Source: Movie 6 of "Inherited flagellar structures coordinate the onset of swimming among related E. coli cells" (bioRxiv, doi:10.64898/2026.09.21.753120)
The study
The authors follow single E. coli MG1655 cells and their descendants in narrow dead-end microfluidic trenches (a mother machine), recording flagellar gene expression and the start of swimming.

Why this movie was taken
To view flagellar gene transcription and a flagellar structural protein in the same cells. The caption names no mutation, so the cells are presumably wild type. Top panel: PClassII-sCFP3A, a reporter of Class II flagellar promoter (fliA) activity. Bottom panel: the same field, mLemon-FliM, a tagged C-ring protein whose spots are used to mark hook-basal bodies; these spots are very dim. Both are greyscale. This chip has traps: small side ports whose back-pressure holds swimming cells in the trenches. Conditioned medium (filtered from a grown culture) is supplied; whether 0 min is the medium switch is not stated. Printed clock 0 to 456 min, about 6 min per distinct frame; some frames repeat. Scale bar 5 µm. Which trench end is closed is not labelled.

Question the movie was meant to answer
How, if at all, do Class II promoter signal and FliM signal relate within cells and lineages over time?

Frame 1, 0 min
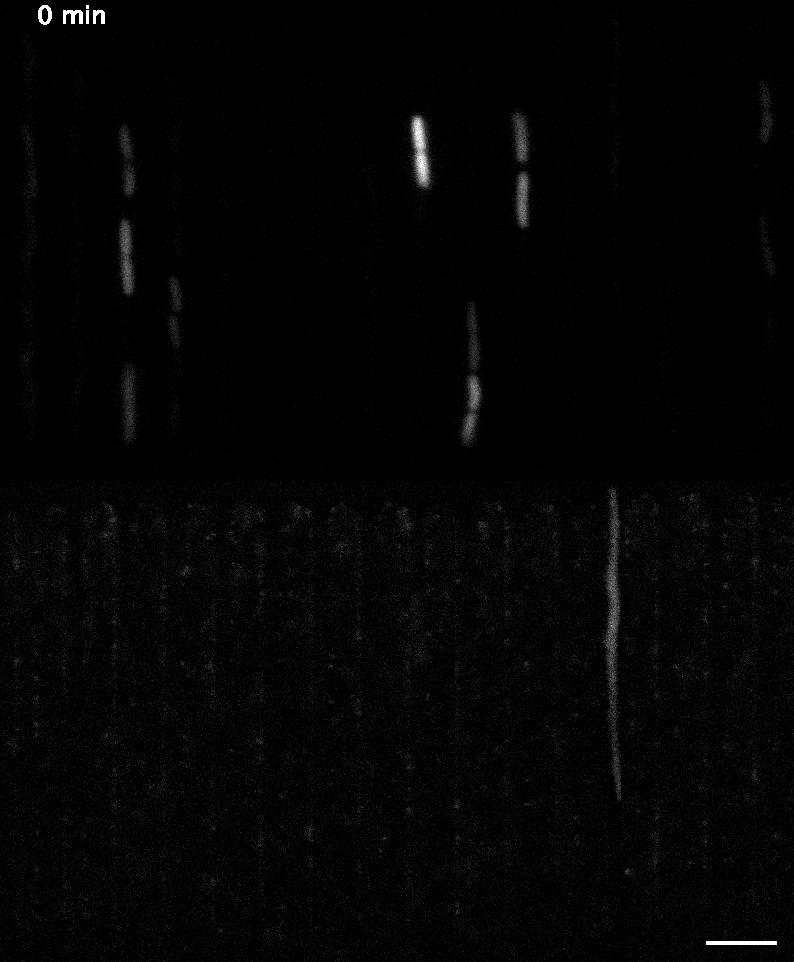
Each of these E. coli cells is deciding whether to build flagella, a costly programme run as a cascade. In E. coli, the master regulator FlhDC switches on Class II promoters, which drive genes for the hook-basal body, including the C-ring protein FliM, and for the sigma factor FliA. Once a hook-basal body is complete, it exports the inhibitor FlgM, freeing FliA to activate Class III genes for filament and chemotaxis. Because the trenches keep relatives in line, the movie can ask whether Class II transcription is followed by FliM assembly, and how both pass to daughters.

At the start, the population is already heterogeneous: strong PClassII-sCFP3A marks cells in only a few trenches, while most are near dark. Neighbours joined at a narrow gap or constriction, such as the brightest pair, have similar levels, as expected if sisters share a stable reporter inherited at division. CFP therefore records past as well as current promoter activity.

mLemon-FliM shows only faint specks, some aligned along trenches, too close to noise to count basal bodies. One filamentous cell, roughly 22 µm long, glows diffusely there with almost no Class II signal; this is probably autofluorescence or a sick cell rather than assembled C-rings.

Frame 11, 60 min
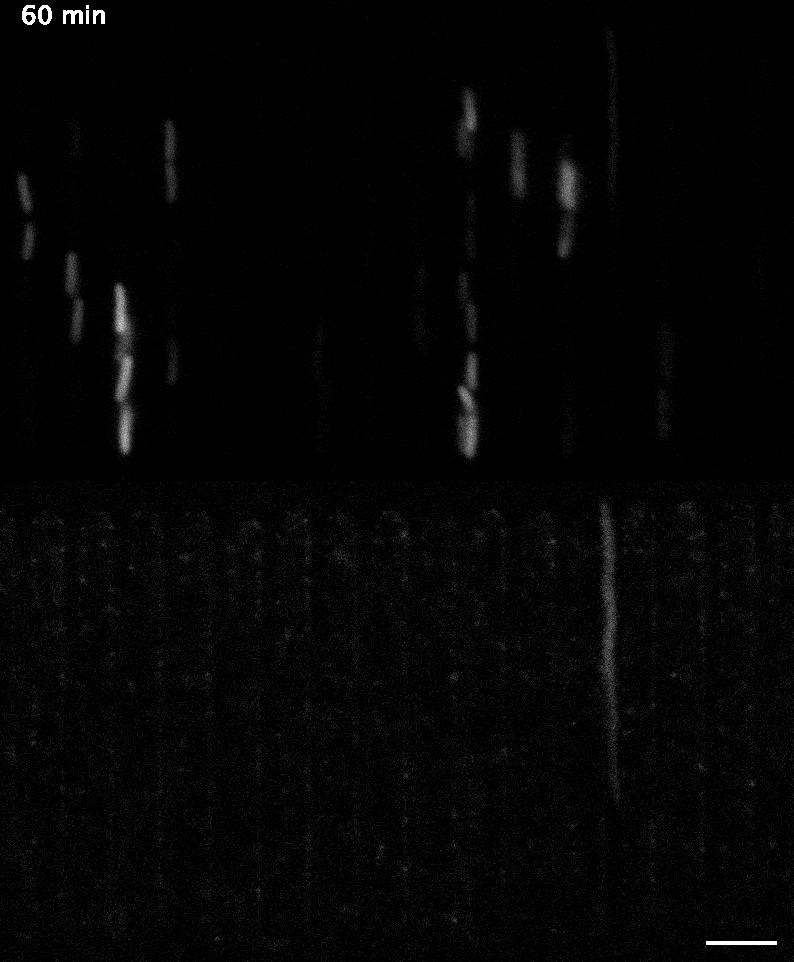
Class II transcription is now switching on in some lineages and persisting in others. Near one trench end, a moderately lit cell line brightens and divides, reaching four strong PClassII-sCFP3A cells by 48 min. Growth should dilute the CFP, so its descendants must be making more, not just inheriting it. Elsewhere, near-dark cells light up gradually between about 24 and 60 min in several trenches. Sisters rise together, yet other trenches stay dark, which suggests cell-intrinsic pulses of Class II activity, probably from fluctuating FlhDC activity, rather than one shared response to medium.

The brightest pair leaves cell by cell: one remains at 12 min and none by 18 min, so its disappearance is not shutdown. The general drift marks that end as the probable outlet. Growth pushing may be enough to explain it, although the last step is about 4 µm in 6 min.

mLemon-FliM shows no matching rise in the brightening lineages. The exception is that last bright cell, which carries a distinct, uneven patch at 12 min just before it leaves. It could be FliM, although CFP bleed-through and the brighter outlet background are not excluded. The filament has not lengthened or divided while its neighbours multiply, which supports a sick, arrested cell.

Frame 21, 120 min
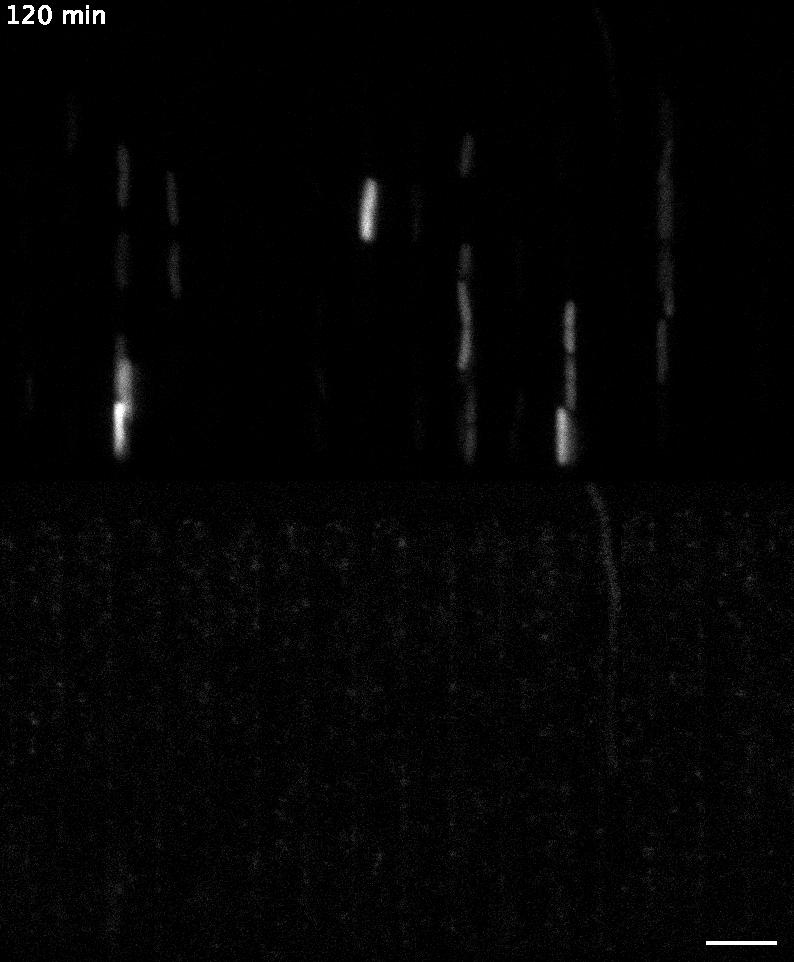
Class II transcription now behaves as pulses, with individual cells switching on and others letting their reporter dilute away. In one previously dark trench a single cell emerges faintly at 102 min and is among the brightest by 120 min. Its trench neighbours stay dark, so relatives need not rise together as I implied earlier. So steep a rise requires strong new CFP synthesis, probably a burst of FlhDC activity.

Closed-end cells are informative because they are not carried out. In two trenches they brighten strongly while relatives nearer the outlet dim, so lineages diverge within a generation or two. In a third, the closed-end cells fall steadily, to about a quarter of their early PClassII-sCFP3A level by 120 min, a genuine decline as growth dilutes the reporter. Elsewhere one cell brightens roughly threefold between 72 and 90 min while lengthening and constricting, so synthesis outpaces growth; it then leaves by 96 min, which is not shutdown.

mLemon-FliM still shows no resolvable change over these cells. FliM assembly may lag, or its spots may be too dim. The filament fades without growing, probably through bleaching or leakage.

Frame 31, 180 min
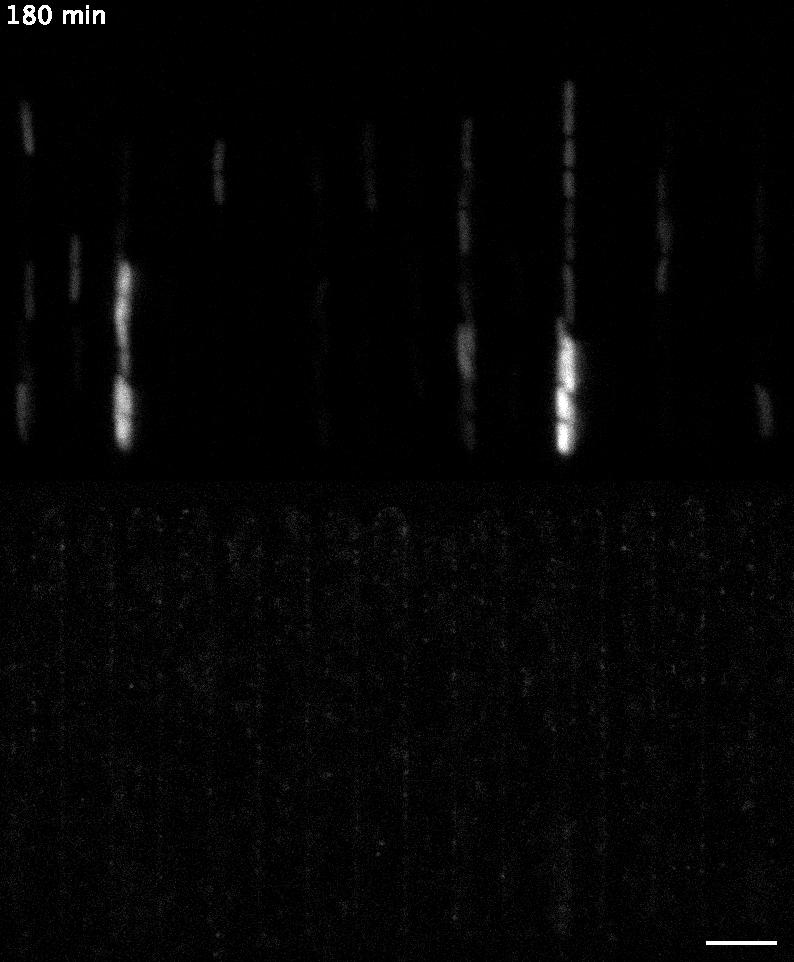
The closed-end lineages show Class II activity spanning divisions: in one trench the cell divides by 138 min, yet its descendants keep brightening to three very strong PClassII-sCFP3A cells by 180 min. Synthesis must therefore outpace dilution, probably because they inherited an active FlhDC state. Their outletward relatives stay much dimmer while multiplying, so two expression states persist side by side in one trench.

New pulses also begin. Closed-end cells in the two outermost trenches light up, and one cell in a fading lineage brightens again by 180 min, so a decline need not be permanent. The former lone riser divides by 138 min into two equally bright daughters, which are gone by 144 min. A dimmer cell near the outlet at 150–156 min cannot be matched to them, so their loss is departure rather than shutdown.

mLemon-FliM becomes visible over that riser from 126 min and strengthens by 138 min, about twofold more in the outer daughter although both daughters are similarly saturated in CFP. That hints at real, unequally shared FliM, but bleed-through and the bright outlet background remain possible, and no clear basal-body spots appear. Only diffuse haze covers the closed-end cells. The filament is gone by 138 min, probably washed out.

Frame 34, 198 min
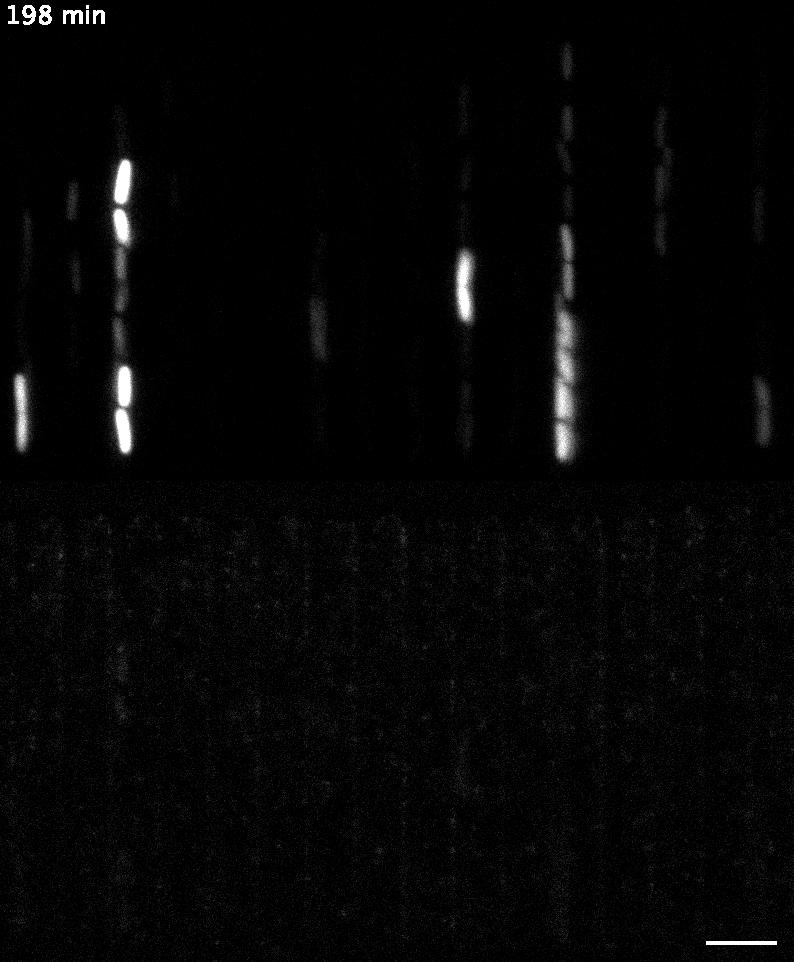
Class II activity is now splitting close relatives into high and low states. In one trench, two strongly lit PClassII-sCFP3A cells lie nearer the outlet and two at the closed end, with three much dimmer cells between them, so expression does not simply follow trench position. Probably FlhDC activity diverged after division, although these cells also come into sharper focus, which exaggerates their rise. The outletward pair separates and tilts by 192 min, then closes up; growth pushing could do this, so it is not evidence of swimming.

The rekindled cell in the fading lineage lengthens yet brightens steeply and is constricting by 198 min, a genuine new pulse. An outermost closed-end cell does much the same. The three very bright cells of the other closed-end lineage give dimmer progeny, suggesting dilution is overtaking synthesis.

mLemon-FliM now shows a compact spot in the inner cell of the outletward pair at 186 and 192 min, moving with the cell, so it may be a C-ring or a cluster of them. By 198 min patches cover both cells of that pair, more strongly than the closed-end pair. The rekindled cell shows only diffuse haze, for which bleed-through is not excluded.

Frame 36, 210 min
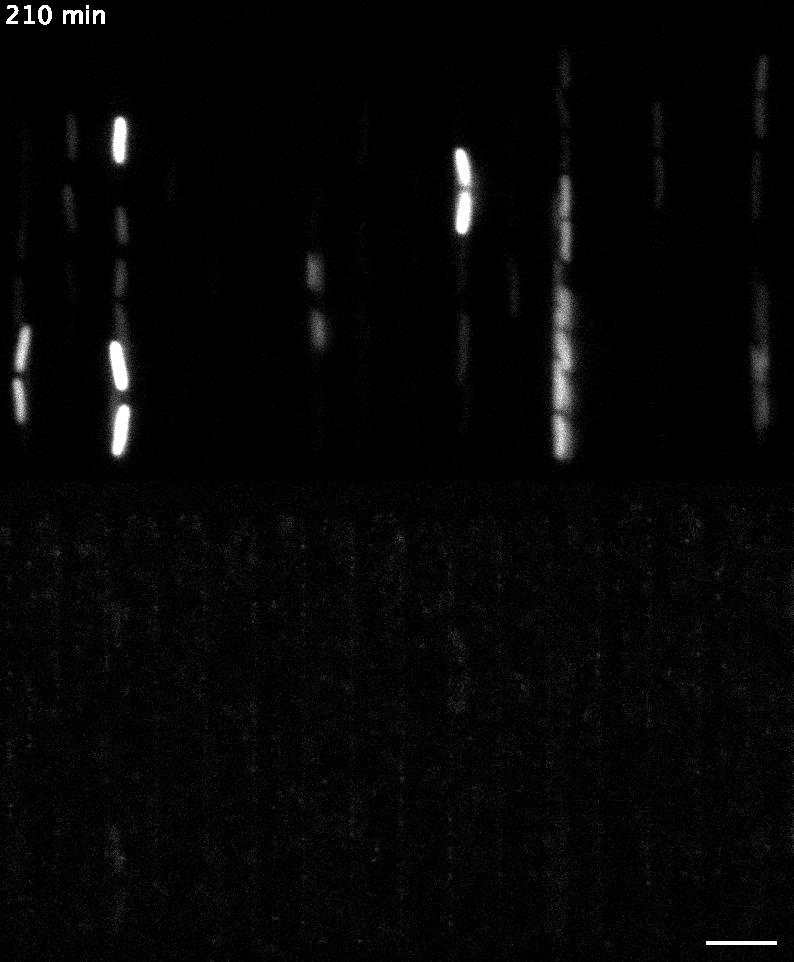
Strong Class II activity is now being carried through division. The rekindled cell splits into two equally bright PClassII-sCFP3A daughters by 204 min, and both remain intense at 210 min. In a previously weak trench, another cell brightens modestly and divides into a matched pair, so its synthesis is outpacing dilution. In the sharply split lineage, the closed-end sisters lengthen and stay very bright beside dim relatives, so the high and low states persist.

mLemon-FliM begins to separate equally lit cells. At 204 min the outermost bright cell carries a strong, uneven patch, almost twice its neighbour's. By 210 min one of the two has left; the weaker remaining signal suggests the FliM-rich one went. At the closed end, the outer sister then has about twice the FliM of its sister although their CFP looks alike, so bleed-through alone does not explain it. No basal bodies can be counted.

Growth pushing no longer explains every movement: the remaining outletward cell moves well ahead of its dim neighbours, and the closed-end sisters draw apart and tilt. The rekindled pair also advances about 6 µm in 12 min, faster than the packed lineage nearby. Flow, unseen dark cells or early motility could each contribute; 6-min sampling cannot show swimming.

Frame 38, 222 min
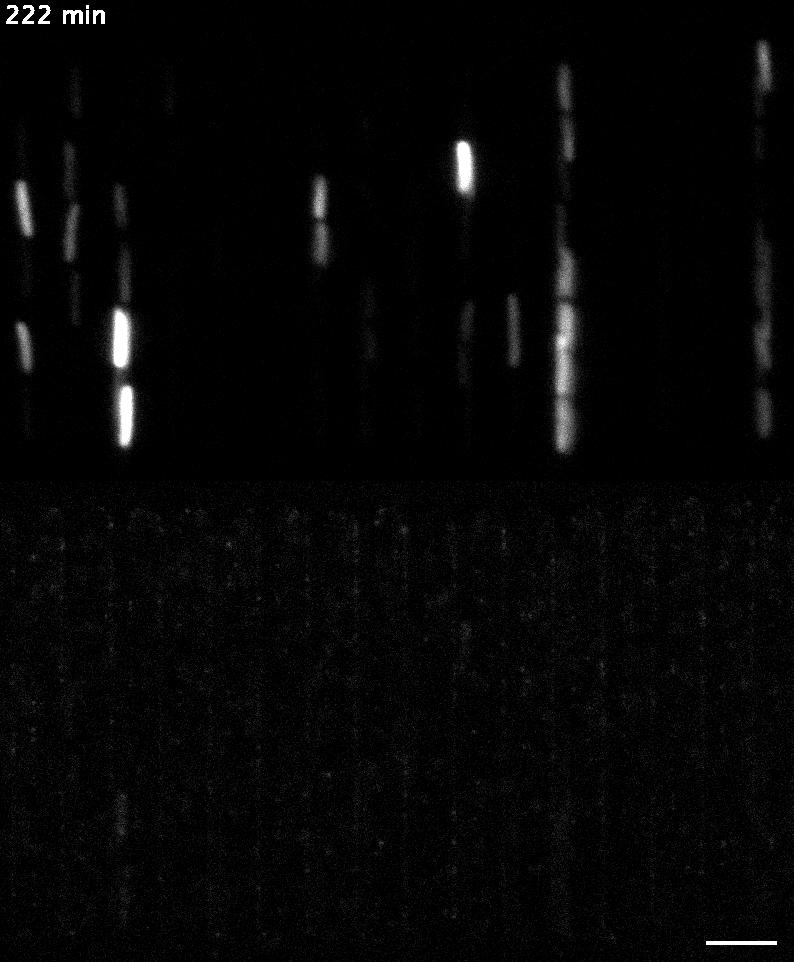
Some cells with active Class II promoters are now moving in ways growth cannot drive. The rekindled sisters split by 216 min, one toward the outlet and the other about 1.5 µm inward, yet by 222 min only one remains, nearer the outlet again. In the next trench a faint cell appears about 4–5 µm deeper by 216 min and is clearly brighter by 222 min. In one outermost trench, touching PClassII-sCFP3A sisters separate, and a very dim cell seems to lie between them. Pushing only moves cells outward in order, so early motility against the trap back-pressure is plausible, though flow or mistaken identity between frames could also explain this.

The closed-end high sisters lengthen and begin to differ: both stay saturated, but by 222 min the outer one has the broader CFP glow, so its Class II transcription probably continues while its sister's slows.

mLemon-FliM follows the same split, with roughly twice as much over the outer sister as over the inner one, and only haze over the remaining rekindled cell and the packed moderate lineage. FliM therefore scales broadly with Class II signal. Some haze may be bleed-through, but the outer sister's excess preceded the CFP difference, which favours real FliM. No distinct basal-body spots can be counted.

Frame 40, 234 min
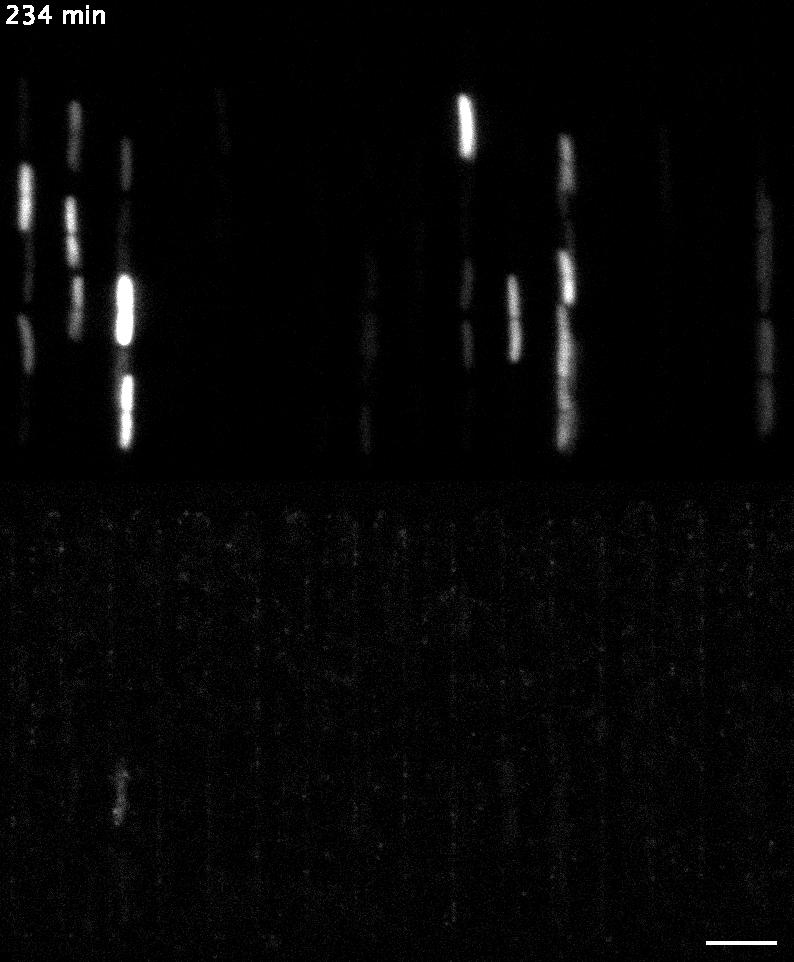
FliM is accumulating in the cell with the strongest Class II activity. The closed-end high sister nearer the outlet lengthens from about 4 to 5 µm while its mLemon-FliM more than doubles and turns grainy, strongest toward its closed-end-facing pole. Its PClassII-sCFP3A core is saturated, but its glow keeps broadening while that of its sister, which is constricting into two, narrows. The sisters therefore no longer match in CFP: the FliM-rich one is also the reporter-rich one, and the FliM-poor sister and rekindled cell have less of both. The uneven grains, which the smooth CFP does not share, could be C-rings forming among free FliM, but they cannot be counted.

Class II promoters also switch on across relatives: three neighbouring cells in one fading trench brighten together, the middle one while constricting. The recently appeared deep cell becomes a brighter, constricted pair, so synthesis beats dilution. Elsewhere, one of two separated sisters strengthens while the other dims, and an outermost lineage fades.

The previously matched pair leaves within 12 min, its last visible member far toward the outlet; swimming or washout could explain this.

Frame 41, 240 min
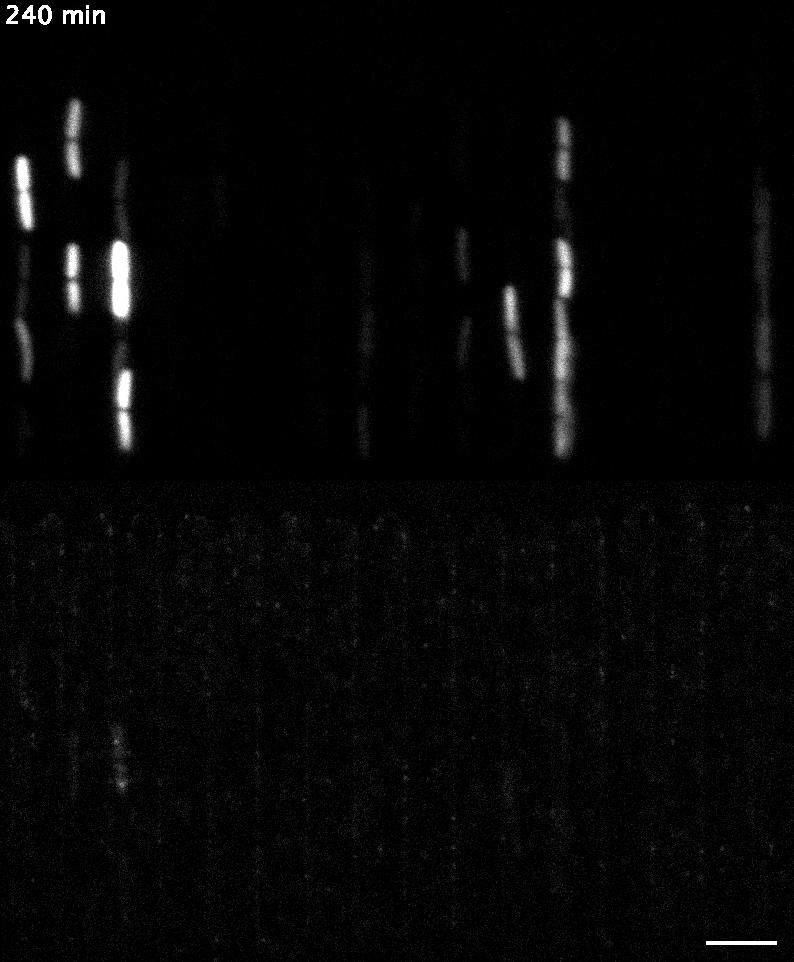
Several lineages are dividing while their Class II promoters remain active, so daughters inherit the reporter and perhaps flagellar parts. The FliM-bearing high sister lengthens to about 5.4 µm, with a slight waist in its saturated PClassII-sCFP3A. Its mLemon-FliM grains lie in both halves with a dip at the waist, supporting real FliM, probably C-rings that division would share between daughters. Its closed-end sister is now clearly two cells with much narrower CFP glow, the innermost hardly saturated, and almost no FliM. In this family, high Class II signal and high FliM therefore go together, and both have been lost together in the other branch, probably by dilution after its promoters slowed.

In the trench with three brightening relatives, only two constricted pairs remain. The brighter pair, if correctly matched, lies about 3 µm deeper with a faint FliM haze, while a deeper relative is missing. Growth cannot push cells inward, so motility is plausible, though flow or mistaken matching remains possible. The rekindled cell has left from near the outlet; its loss is not shutdown and could be swimming or washout.

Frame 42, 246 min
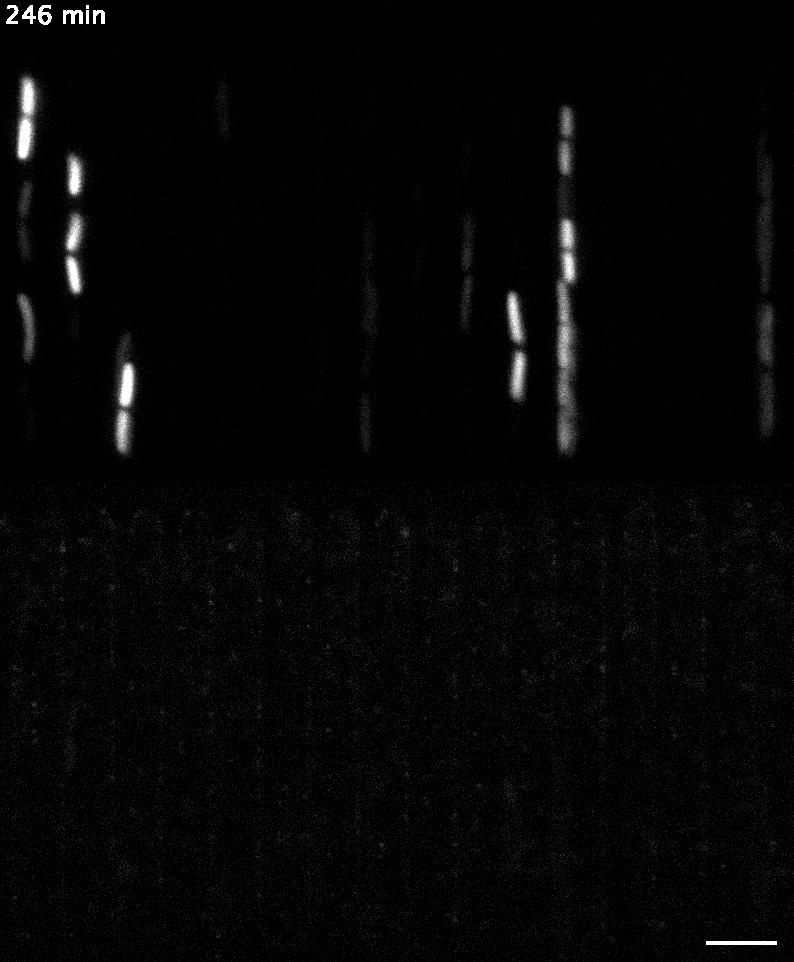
The high-FliM cell has left its trench, so its C-ring-like grains went with it rather than being dismantled. Within one interval this saturated PClassII-sCFP3A cell and the dim relatives ahead of it disappear, while the dim cell just behind and the two closed-end sisters barely move. Leaving would take about 18 µm or more of travel, against roughly 1 µm in the packed lineage. A cell swimming out and shoving its neighbours ahead is therefore plausible, although flow could also have pulled them out and no swimming was caught.

In the neighbouring trench, four Class II-positive cells become three, with spacing and brightness too shuffled to match safely; a faint FliM haze remains over the inner two. The deep lineage has separated into two brighter daughters, the inner reaching about 1.6 µm deeper, so promoter activity continues and mobility is possible. The innermost closed-end sister looks dimmer, perhaps an early decline or a focus change.

